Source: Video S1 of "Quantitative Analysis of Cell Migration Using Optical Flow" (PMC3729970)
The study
The authors film cranial neural crest cells in living zebrafish embryos and use an optical flow algorithm, with a fit to an affine transformation, to measure movement of the whole labelled population rather than of single tracked cells. They compare untreated embryos with embryos kept in 100 or 200 mM ethanol from 4 hours post-fertilization.

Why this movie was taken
It is the untreated control example. The embryo carries the sox10:EGFP transgene, so cranial neural crest cells are green; other tissues are not labelled. It is mounted in low-melting agarose in embryo medium and imaged by spinning disc confocal (30 images per stack, 1 µm steps, one stack every 7.5 min, deconvolved). Recording runs about 6 h, from the 6–8 somite to the 20–22 somite stage. Single panel, frontal (dorso-frontal) view: dorsal/posterior at the top, anterior toward the bottom. No clock, labels or scale bar are visible in the frames shown.

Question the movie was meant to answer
How do the labelled cranial neural crest cells on the left and right sides of the head move over this period in an untreated embryo, in which directions and when?

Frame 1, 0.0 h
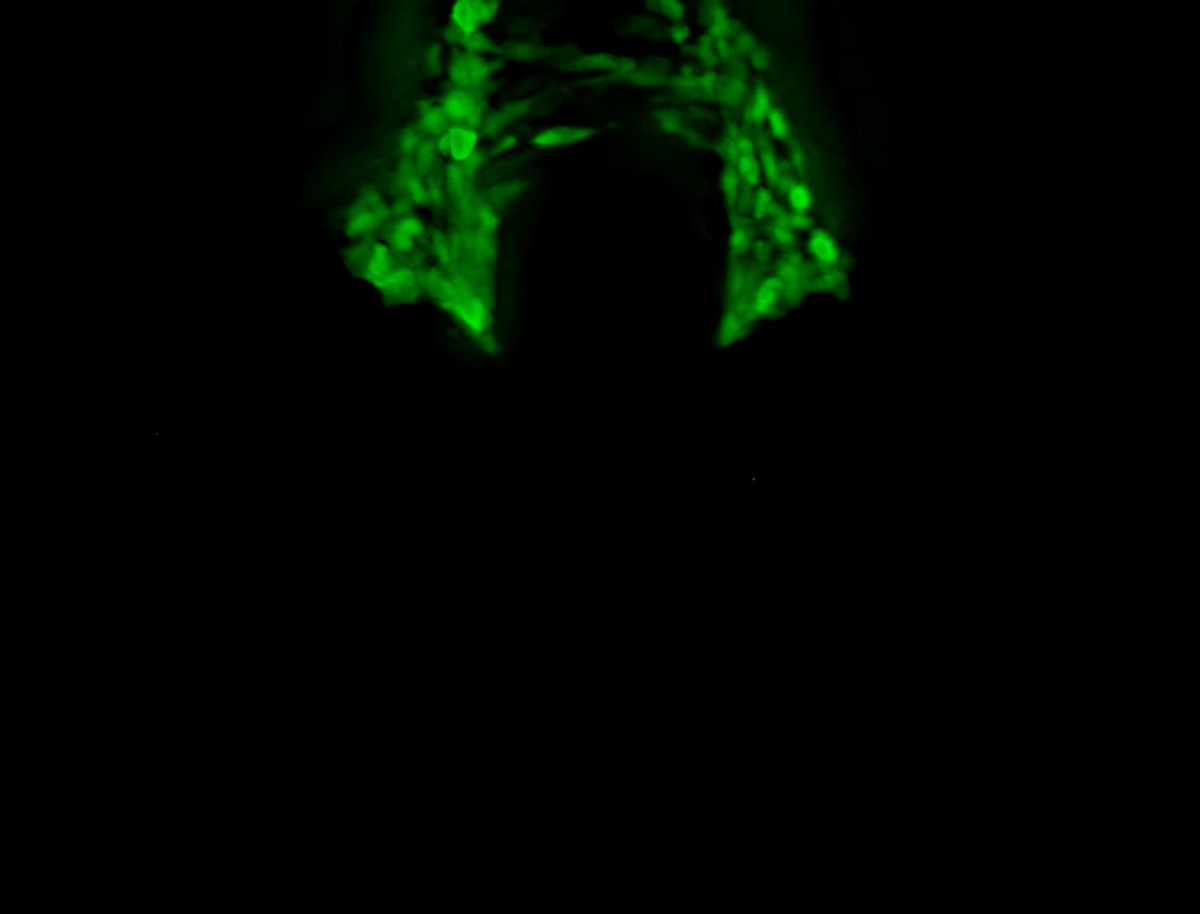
The cranial neural crest is a migratory population born along the edges of the neural plate. Its cells loosen from the neuroepithelium and crawl out in streams, later building much of the facial skeleton, peripheral glia, some cranial sensory neurons and pigment cells. In other work, these cells move by actin-driven protrusion, steered by contact with one another, chemokines such as Cxcl12, and surrounding tissues. Sox10 switches on as crest is specified, so EGFP marks these cells, while brain, eyes and skin remain unlabelled. The experiment asks how the two populations normally advance, as a baseline for ethanol-exposed embryos.

Migration has probably already begun. Crest cells form two roughly mirror-image bands flanking the unlabelled midline, presumably the brain, and no labelled cells have entered the anterior head. Each band broadens anteriorly into a medial point and a lateral lobe, suggesting that crest is dividing around an obstacle, probably the optic vesicle: one part between eye and brain, the other behind the eye. Cells are packed closely enough to move as a group, though gaps separate some on one side. Farther back, spindle-shaped cells stretch across the midline, probably over the dorsal brain; a single frame cannot show which way they are travelling.

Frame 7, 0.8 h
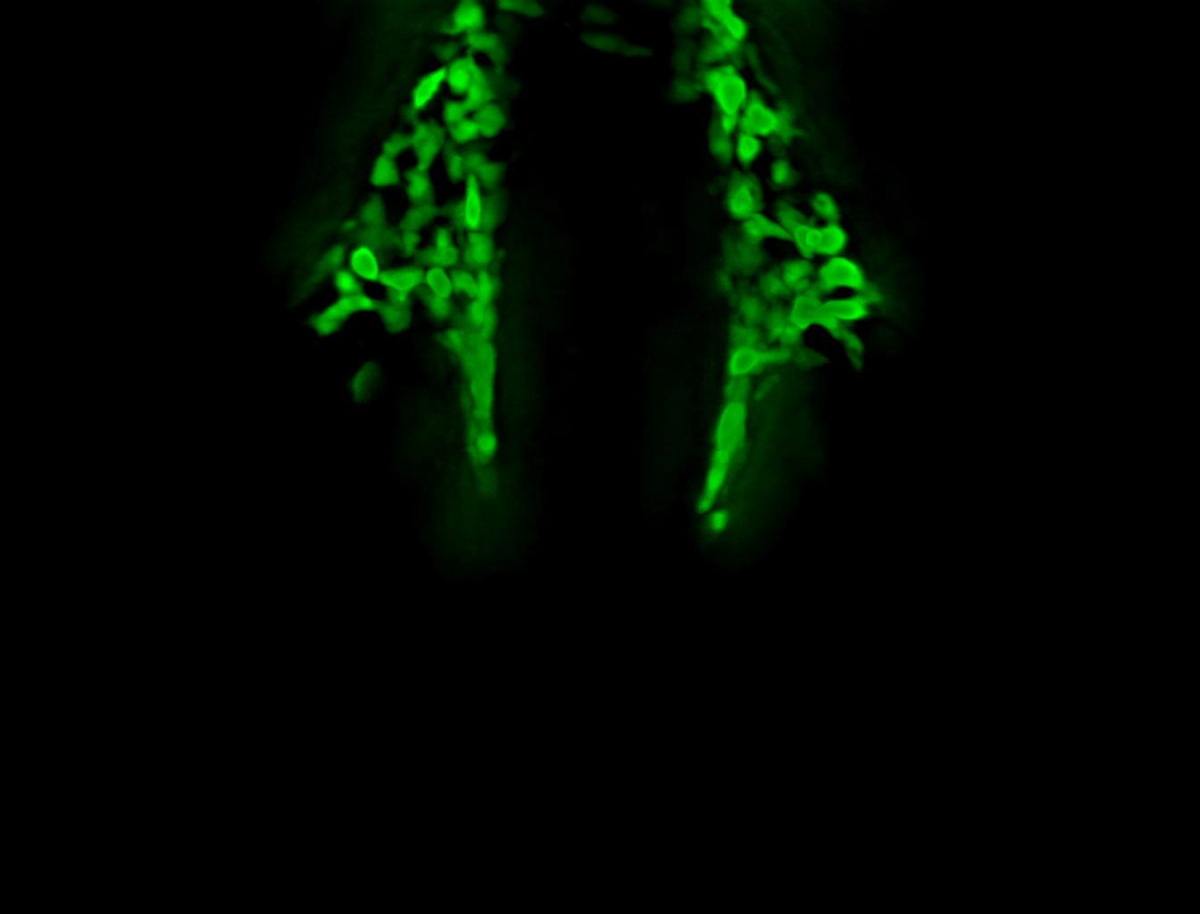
The crest is advancing into the anterior head on both sides, and its two branches now behave differently. Each medial point has lengthened steadily into a narrow stream, only one or a few cells wide, with elongated cells in line along the brain's presumed edge. The right-hand stream gets farther, with a small labelled cell or fragment just beyond its tip. The lateral lobes advance much less, so embryo drift alone cannot explain the extension. This supports the guess that crest divides around the optic vesicle, whose narrow boundary with the brain probably channels the medial cells.

The lateral cells instead loosen: gaps open, protrusions reach outward, and one cell appears ahead of the left lobe. Contact repulsion could drive this spreading, but is not tested here.

The midline is clearing as well. One spindle-shaped cell moves laterally to the left band and rounds up, suggesting dorsal cells are joining the flanking streams, although others may have left the imaged volume.

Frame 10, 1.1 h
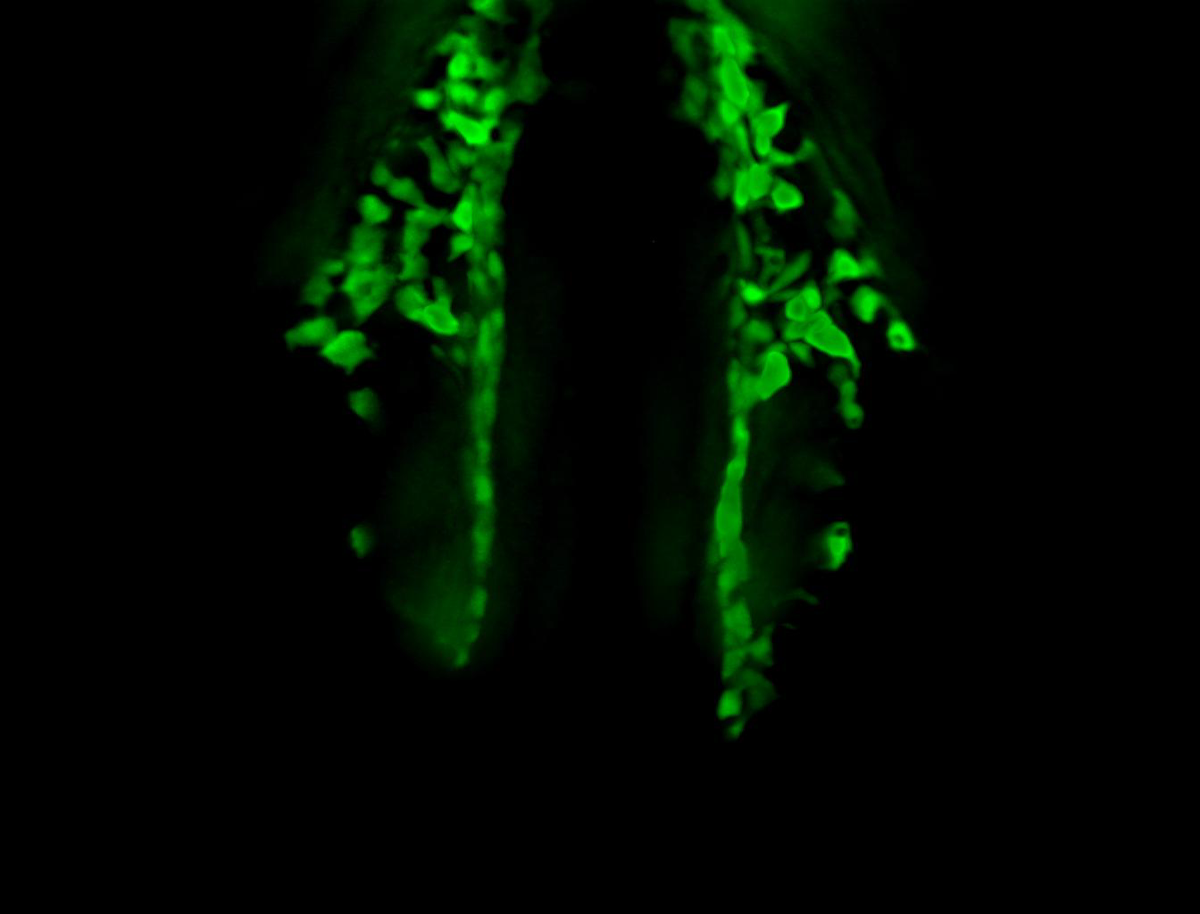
The medial crest streams keep extending, and crest is beginning to surround what is probably the eye. Both tips now lie about five cell lengths farther anteriorly, as chains of elongated cells against the presumed brain edge. On the right the tip advances in every frame, but the large cell behind it, which can be followed throughout, moves only two to three cell lengths, while fragments appear ahead of it and fill in to a more continuous chain. The left tip gains most of its length late, in a sudden jump. Crawling alone therefore explains only part of the reach on either side; probably cells, or the embryo, also shifted into the imaged volume. The right front then broadens laterally into several irregular, protrusive cells, perhaps because they have passed the tight eye-brain boundary.

Single crest cells now lie well ahead of both lateral lobes, first on the right, tracing the far side of the same unlabelled territory. This strengthens the optic vesicle interpretation, although their paths are not fully visible. The lobes spread outward and loosen further. The last conspicuous midline cell stretches to the right band and then disappears from the midline, consistent with dorsal cells joining both flanks.

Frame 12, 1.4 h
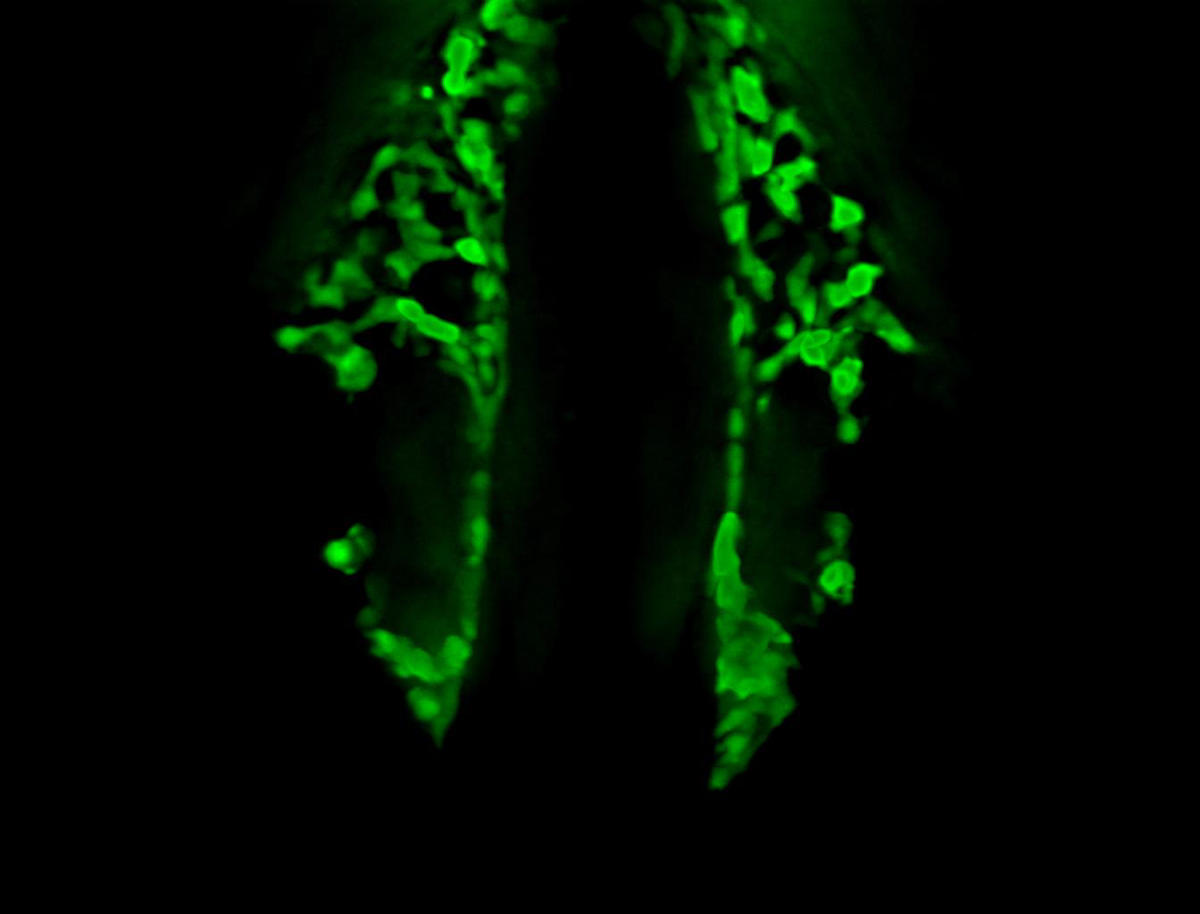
The leading crest cells are now wrapping around the front of the presumed eye, so the medial streams turn from narrow chains into spreading sheets. In other zebrafish embryos the leading lateral crest reaches the new eye at about 14 hours post-fertilization and wraps its brain-facing side as a sheet of cells in broad contact [PMC7323998]; the route and stage here fit that. On the right, the broadened front fills in, sends out a pointed tip and moves a little over one cell length anteriorly. Behind it the chain thins and develops gaps, suggesting that cells pass through the narrow corridor faster than new ones enter.

The left stream now does the same, and its tip gains nearly two cell lengths: a row of cells appears in one step, reaching laterally from its tip, then thickens. Diffuse signal was already present there, so some of these cells probably rose into the imaged volume rather than crawling that far. Faint cells nearly link this row to the isolated lateral cells, which barely move on the left and creep forward on the right.

The lateral lobes hardly advance. Their cells instead open into a mesh joined by long protrusions, so contact is retained even as they disperse.

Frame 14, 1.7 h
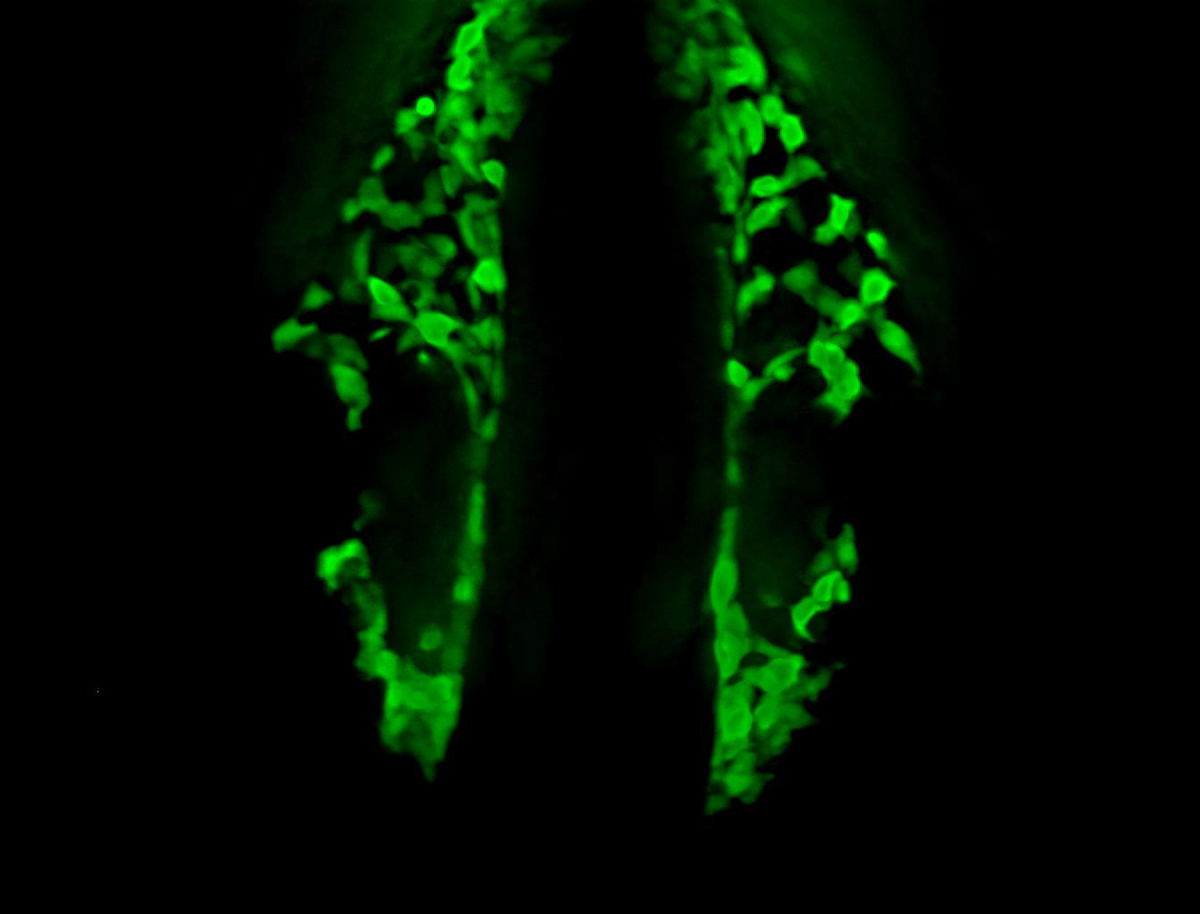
The crest is closing a ring around the presumed eye, as the medial streams spread laterally to meet the isolated lateral cells. On the left, a chain of cells fills most of the gap between them while the front sheet thickens. On the right, the sheet broadens and opens into distinct, protrusive cells, and the lateral cluster stretches toward it, leaving a narrow gap. Both tips advance only about one cell length, so growth here is now more lateral than forward; cells entering the imaged volume may add to it.

The right corridor keeps moving cells: one large elongated cell slides forward along the presumed brain edge. Behind the eye, a right-lobe cell extends a long process toward the stream, and by the end a thin bridge of cells reaches it, probably a recruitment route into the depleted chain.

The left lobe's leading cells stretch forward along the eye's outer edge, whereas the right lobe's front extends and then shortens, gaining little ground. Dim cells increase beside the posterior midline, possibly later dorsal crest arriving.

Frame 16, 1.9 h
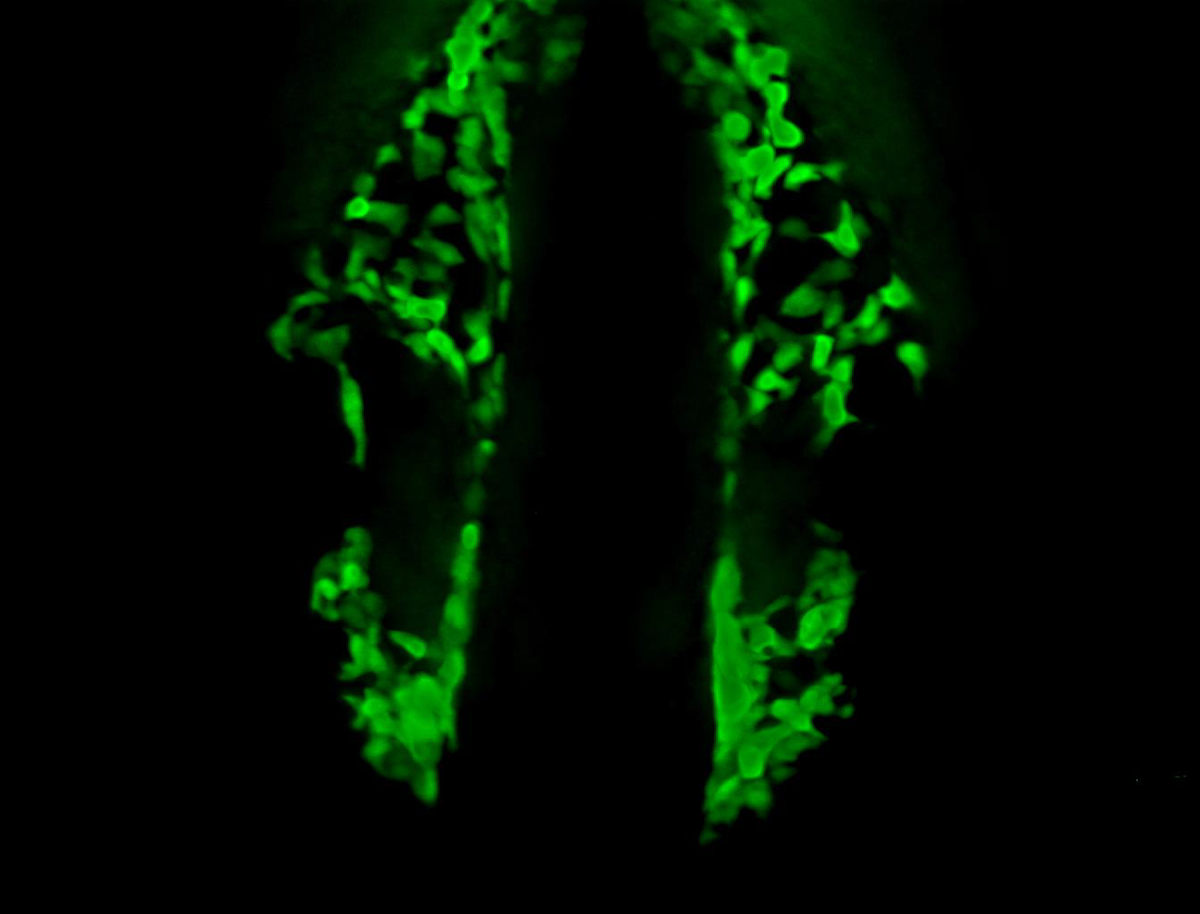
The crest is still moving forward through the eye-brain corridor faster than it is replaced, and the left stream now shows the same deficit as the right. The bright rear of each stream slides forward, leaving only dim, scattered cells behind it, while both tips advance about one cell length. On the right, the cells ahead close up into a thick file against the presumed brain edge.

In front of the eye, the left sheet loosens into distinct, protrusive cells. On the right, cells with fine processes appear between stream and lateral cluster, nearly bridging the gap; some probably rose into the imaged volume.

The left lobe's leading cell stretches into a long spindle along the eye's outer edge, probably following the cluster ahead but not touching it. The right lobe's front rounds up, then protrudes forward again, consistent with crawling in bouts. The bridge behind the right eye breaks into short, separate cells without visibly feeding the corridor, weakening the recruitment idea.

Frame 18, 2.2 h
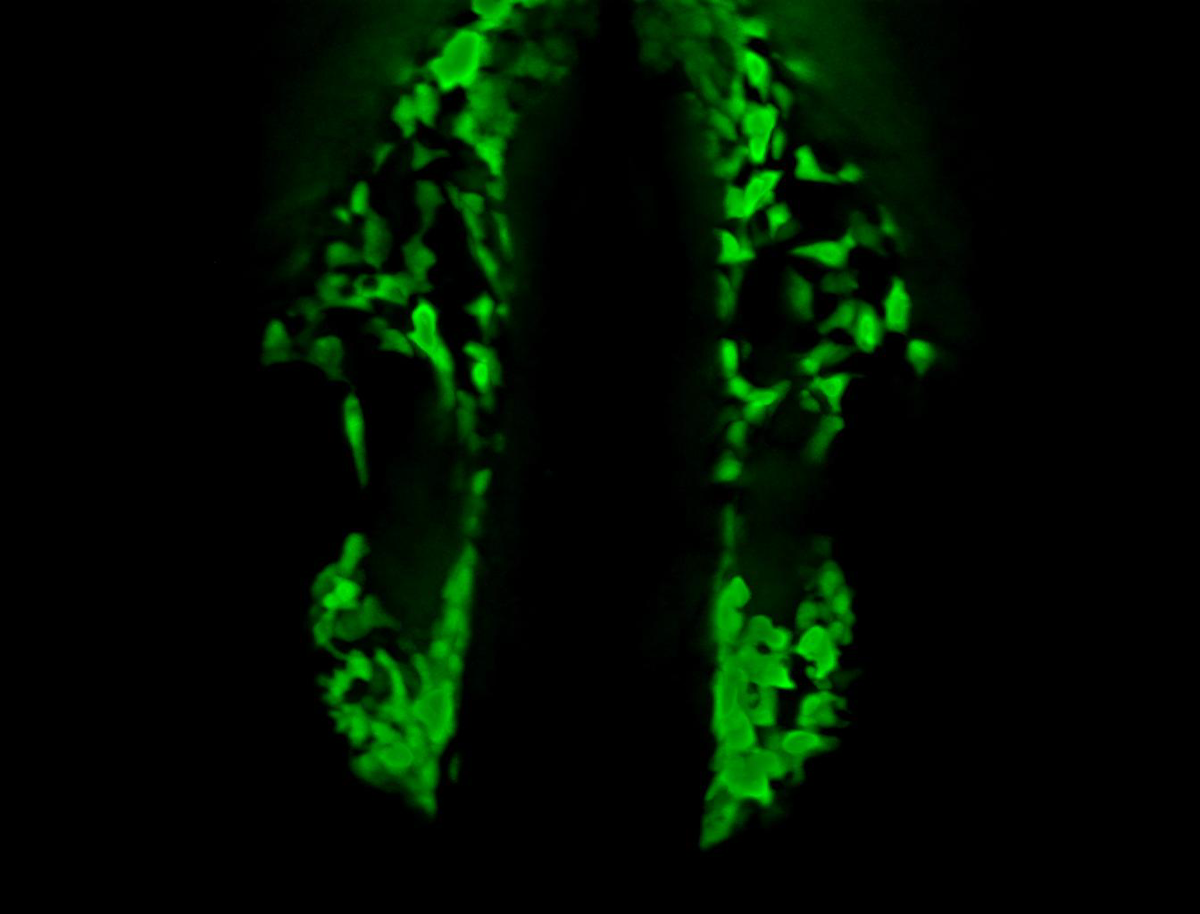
The crest is resupplying the eye-brain corridor from behind, while the front spreads more than it advances. On the right, bright cells from the lobe's medial edge move into the corridor entrance where only dim cells remained, and one stretched cell now links lobe to file. This revives the recruitment idea I had weakened, though rising cells could contribute. On the left, a rounded bright cell slides forward along the presumed brain edge and a long lobe cell reaches toward the corridor. The older streams' rears also keep moving forward.

In front of the eye, both tips gain less than a cell length. The thick right file separates into distinct, broad cells that fill much of the space beside it, and the left sheet opens into a mesh of processes reaching the lateral cluster. Cells leaving confinement probably spread until they meet neighbours.

The left spindle cell creeps forward, narrowing its gap to that cluster while a fine thread trails back toward the lobe. Both lobes loosen further with little net advance.

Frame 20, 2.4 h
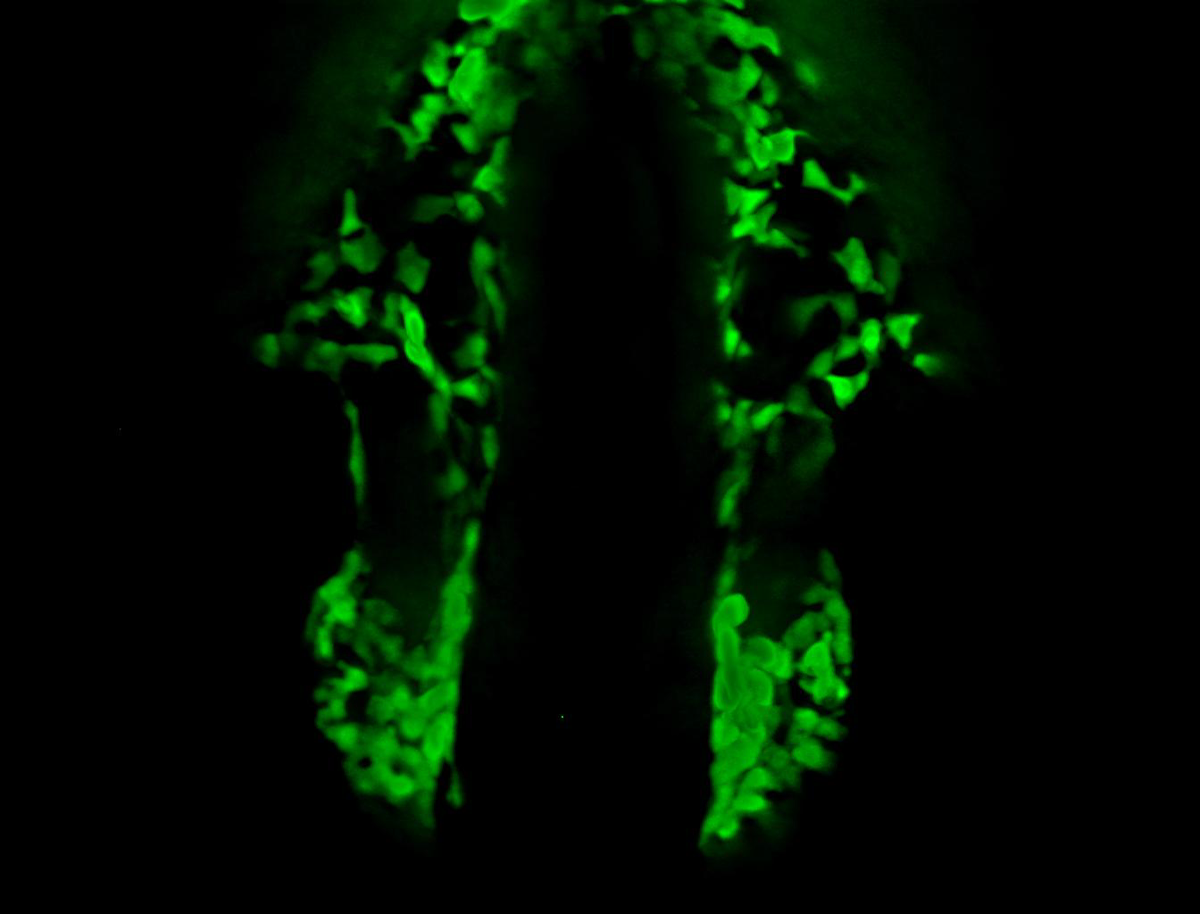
The crest is refilling the eye-brain corridor and coupling it to the front, which now fills in rather than advances. On the left, a slim cell slides forward along the presumed brain edge in two steps and joins the stream's rear, while cells behind it send fine processes into the gap. On the right, the corridor cells move about one cell length forward and nearly reach the stream. Right-lobe cells also line up in contact from the lobe to the corridor entrance, supporting recruitment, though no cell can be followed all the way through.

Both anterior tips hold their positions. Behind them the left mesh closes into a denser sheet, and the right file abuts the lateral cluster; crowding probably limits further spreading, although cells rising into view could contribute.

The left spindle thins and nearly reaches the cluster ahead. Both lobes keep opening, and a right-lobe cell at the eye's rear edge flattens or sinks from view.

